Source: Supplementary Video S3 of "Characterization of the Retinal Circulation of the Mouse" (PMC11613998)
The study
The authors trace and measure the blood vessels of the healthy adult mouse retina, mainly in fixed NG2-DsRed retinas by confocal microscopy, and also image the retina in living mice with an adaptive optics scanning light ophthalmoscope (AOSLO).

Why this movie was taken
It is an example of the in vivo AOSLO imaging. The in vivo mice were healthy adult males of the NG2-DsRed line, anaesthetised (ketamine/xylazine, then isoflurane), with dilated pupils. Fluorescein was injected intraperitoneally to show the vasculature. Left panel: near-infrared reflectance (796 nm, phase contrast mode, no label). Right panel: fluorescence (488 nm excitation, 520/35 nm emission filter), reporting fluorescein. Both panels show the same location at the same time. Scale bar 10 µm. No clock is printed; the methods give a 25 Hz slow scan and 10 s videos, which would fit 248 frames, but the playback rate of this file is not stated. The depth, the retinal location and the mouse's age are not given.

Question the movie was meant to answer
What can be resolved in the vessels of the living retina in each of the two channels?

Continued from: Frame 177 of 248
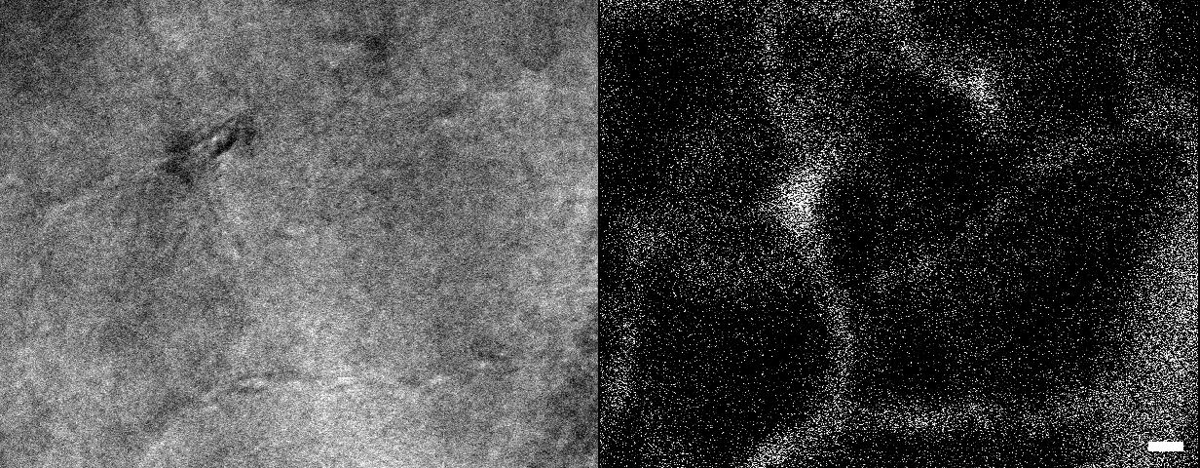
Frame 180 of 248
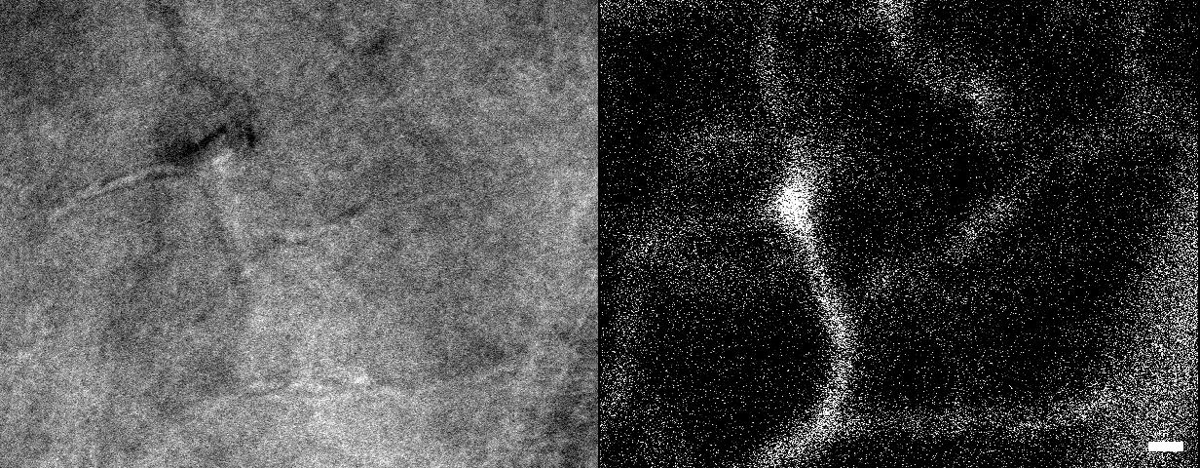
Flow has restarted in the oblique capillary. One frame in, the dye patch that had stood still lies closer to the far end. In the next frame fresh plasma enters beside the fork, and one frame later this dye lies about 35–55 µm along, back near 0.8–0.9 mm/s at 25 Hz. The pause therefore cleared by itself within a fraction of a second.

Dye also returns strongly to the main capillary, but in steps. One frame in, a continuous column re-forms. In the next frame the junction spot and the stretch just below it weaken while the lower vessel keeps its dye, which fits red cells briefly occupying the upper stretch. One frame later, spot and column are narrow and intense, with no traceable front.

Reflectance follows the contents: the spot's streaks become one dark band with a bright edge, the same pattern that accompanied the bright column six frames ago, and the oblique and main capillaries are outlined too. The neighbouring capillary beyond the sideways arm fades while the oblique one fills, again independently.

The haze by the sideways arm shifts and thins, again not leakage. Single cells remain unresolved.

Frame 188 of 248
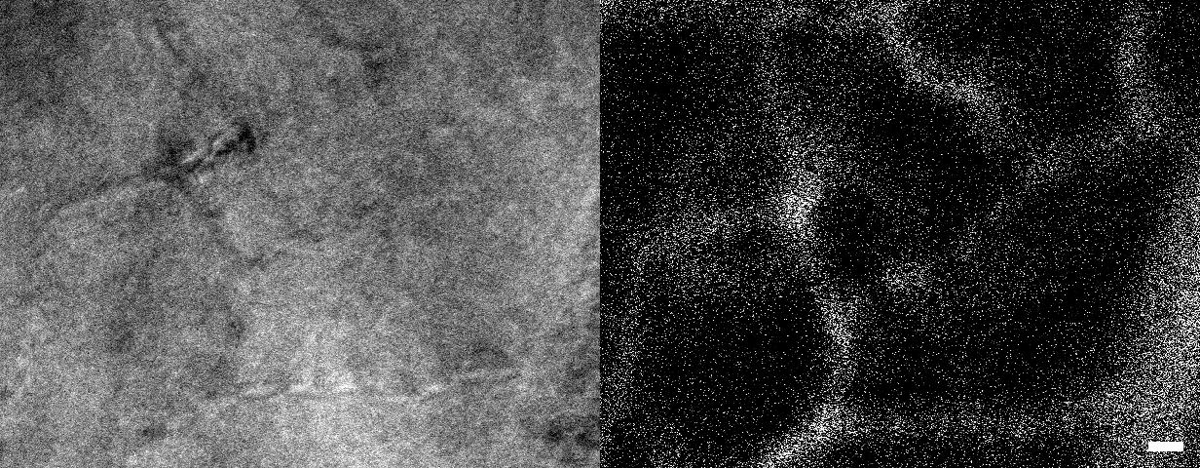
Red cells probably occupy the main capillary between the junction spot and the oblique fork now, leaving dye in the vessel below. The main capillary weakened, recovered as a continuous column about halfway through, and then in the last frame (40 ms at 25 Hz) that stretch nearly emptied, without a traceable front. A dark line marks it in reflectance, and the sideways arm's line is dark too.

The oblique capillary keeps flowing. Two dye patches near the fork and in mid-branch are each found about 33 µm further out one frame later. It nevertheless shows a patch near the fork in much the same place in several frames. Moving plasma would not stay there, so this is more likely a fixed feature, such as a small bulge or a bend in depth, that lights up whenever plasma passes.

The capillary above runs toward the far half of the oblique one but fades short of it after a bright patch, probably turning out of the focal plane. Another vessel does converge on the oblique capillary's far end. Single cells remain unresolved.

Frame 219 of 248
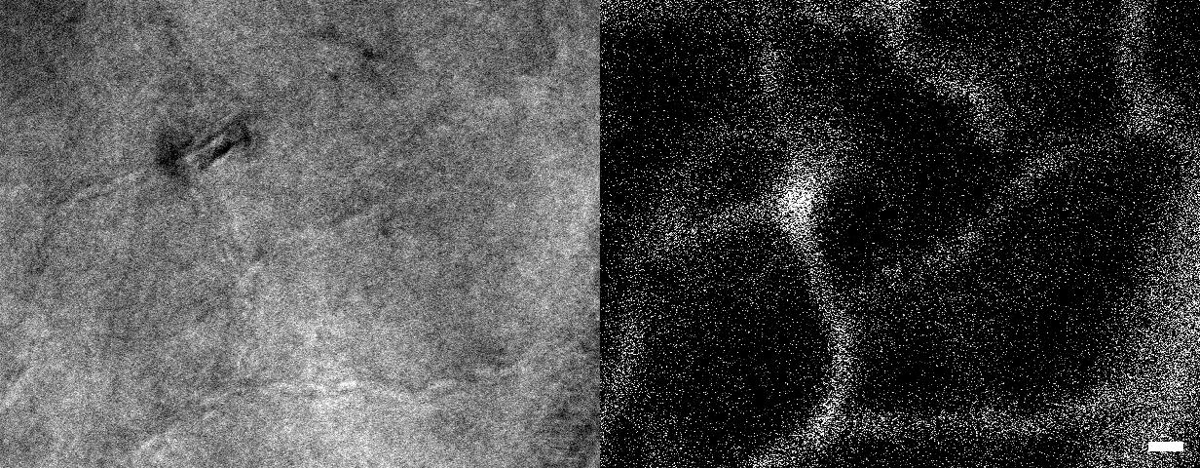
Plasma keeps refilling these capillaries after every dim frame, over about 1.2 s at 25 Hz, and every stretch that emptied carries dye again, so none of the traced capillaries stays blocked. The spot and main capillary are weak early on, fill, fade and fill again, each phase lasting one or a few frames. Dye patterns in the sideways arm and the branch above still move away from the spot, at about 65 µm per frame, so their direction has not changed. At the end the arm and the far half of the oblique capillary are full, while the stretch below the spot and the oblique branch's first part are low. The main and oblique capillaries show no consistent opposition.

The dye patch near the oblique fork comes and goes in the same place, as a fixed feature lit by passing plasma would. The oblique capillary arcs smoothly to the vessel converging at its far end, while the capillary above stops short of it.

In reflectance, the spot was a dark band with a bright edge three frames ago, when its dye was intense. It has a bright core between dark edges now that its dye is only average. The contrast therefore still follows vessel contents. Single cells remain unresolved.

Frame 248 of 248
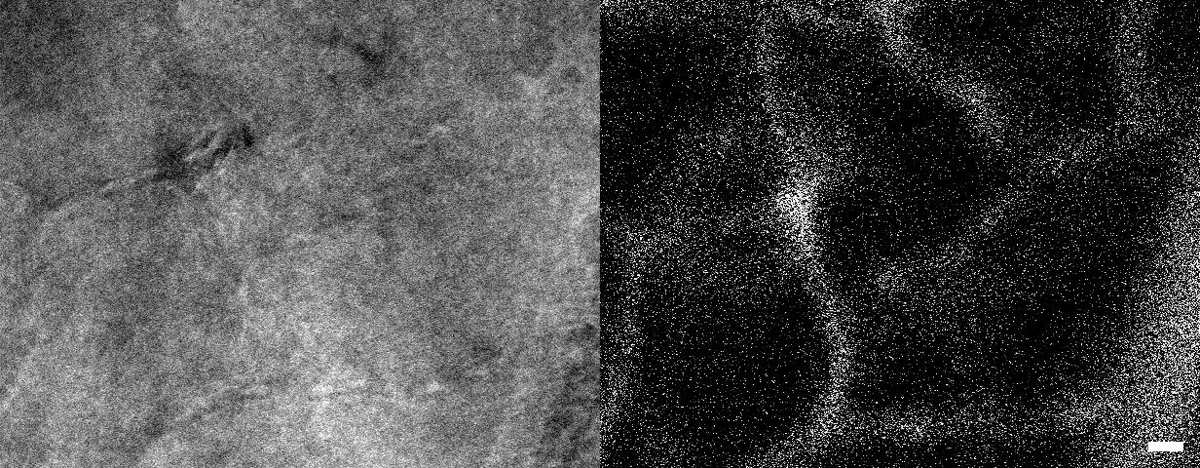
Perfusion continues to the end in the same directions. Dye patterns in this last second move outward along the oblique capillary at about 35 µm per frame, and away from the spot in the arm and the branch above at about 67 µm, or 0.9 and 1.7 mm/s at 25 Hz. The main capillary weakens, refills, then almost loses its dye just below the junction spot in one frame while the arm stays filled. Red cells in that stretch would explain the gap, and it has partly refilled by the end. Its contents are replaced between frames, so its own direction cannot be read.

The bright patches near the oblique fork and near the end of the capillary above recur in fixed places while blood streams past, so they are probably local widenings or turns in depth, not stalled plasma. The haze around the arm still does not accumulate; it traces an out-of-focus loop.

Overall, fluorescein resolves the perfused lumen. Reflectance shows only parts of the network in any frame, but its flicker over the whole movie outlines nearly all the in-focus capillaries within its view, often as paired lines. Its bright-dark reversals follow the dye, so they report passing cells and plasma between walls. I cannot follow single cells in either channel.

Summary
Plasma carries fluorescein through a capillary mesh in the living mouse retina, beside a much wider vessel. The layout stays constant while dye in single segments is replaced from frame to frame (times assume 25 Hz), because trains of red cells and plasma gaps stream through.

Blood leaves the junction spot along the sideways arm and the branch above, at about 1.7 mm/s. It leaves the main capillary through the oblique branch at about 0.8 mm/s (frames 32–34, 147–149) and through the lower side branch toward the wide vessel at about 1.8 mm/s. The main capillary's own direction is unresolved, because its contents change completely between frames. It nearly empties in a single frame at 5.8 s (frame 146) and refills in the next.

At about 6.9–7.0 s (frames 174–177) flow in the oblique branch pauses for about 0.12 s, then restarts. No traced capillary stays blocked, and perfusion continues to 9.9 s. The tissue also shifts slightly at about 3.4 Hz, probably with the heartbeat; 186–302 beats per minute is reported in anaesthetised mice [PMC6516827].

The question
Largely answered. Fluorescein resolves perfused lumen: capillaries, forks, the wide vessel and an out-of-focus loop around the sideways arm. Followed over frames, its patches and gaps give flow direction and speed in several capillaries.

Reflectance shows only parts of the network in one frame, but its flicker over the movie outlines nearly all in-focus capillaries within its view, often as paired lines. Its reversals between bright and dark follow the dye signal, most clearly at the junction spot (frames 113, 116, 149, 174), so they mainly report passing cells and plasma; focus shifts are a minor factor. The two channels are offset by about 11 µm. I could not follow single blood cells or identify pericytes or endothelial cells in either channel.

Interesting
First, the oblique branch stops briefly while its neighbours keep flowing (frames 174–177). A white cell squeezing through at the far junction, or a momentary pressure balance there, could hold it. Confidence in the pause is moderate to high, in either cause low. Faster imaging with labelled leukocytes would test it.

Second, the junction spot sends blood into at least two branches. It could be fed by a vessel rising from another layer, or by the main capillary flowing up to it. I lean toward the vessel in depth, because the spot is so intense, with low to moderate confidence. A focal series and a line scan across the main capillary would decide.

Third, the oblique and lower side branches both carry blood toward the wide vessel. That suggests they drain into a venule, unless they merely pass over it. Confidence is moderate for the direction, low for the connection. A depth stack, with the vessel traced to an artery or vein, would test this.

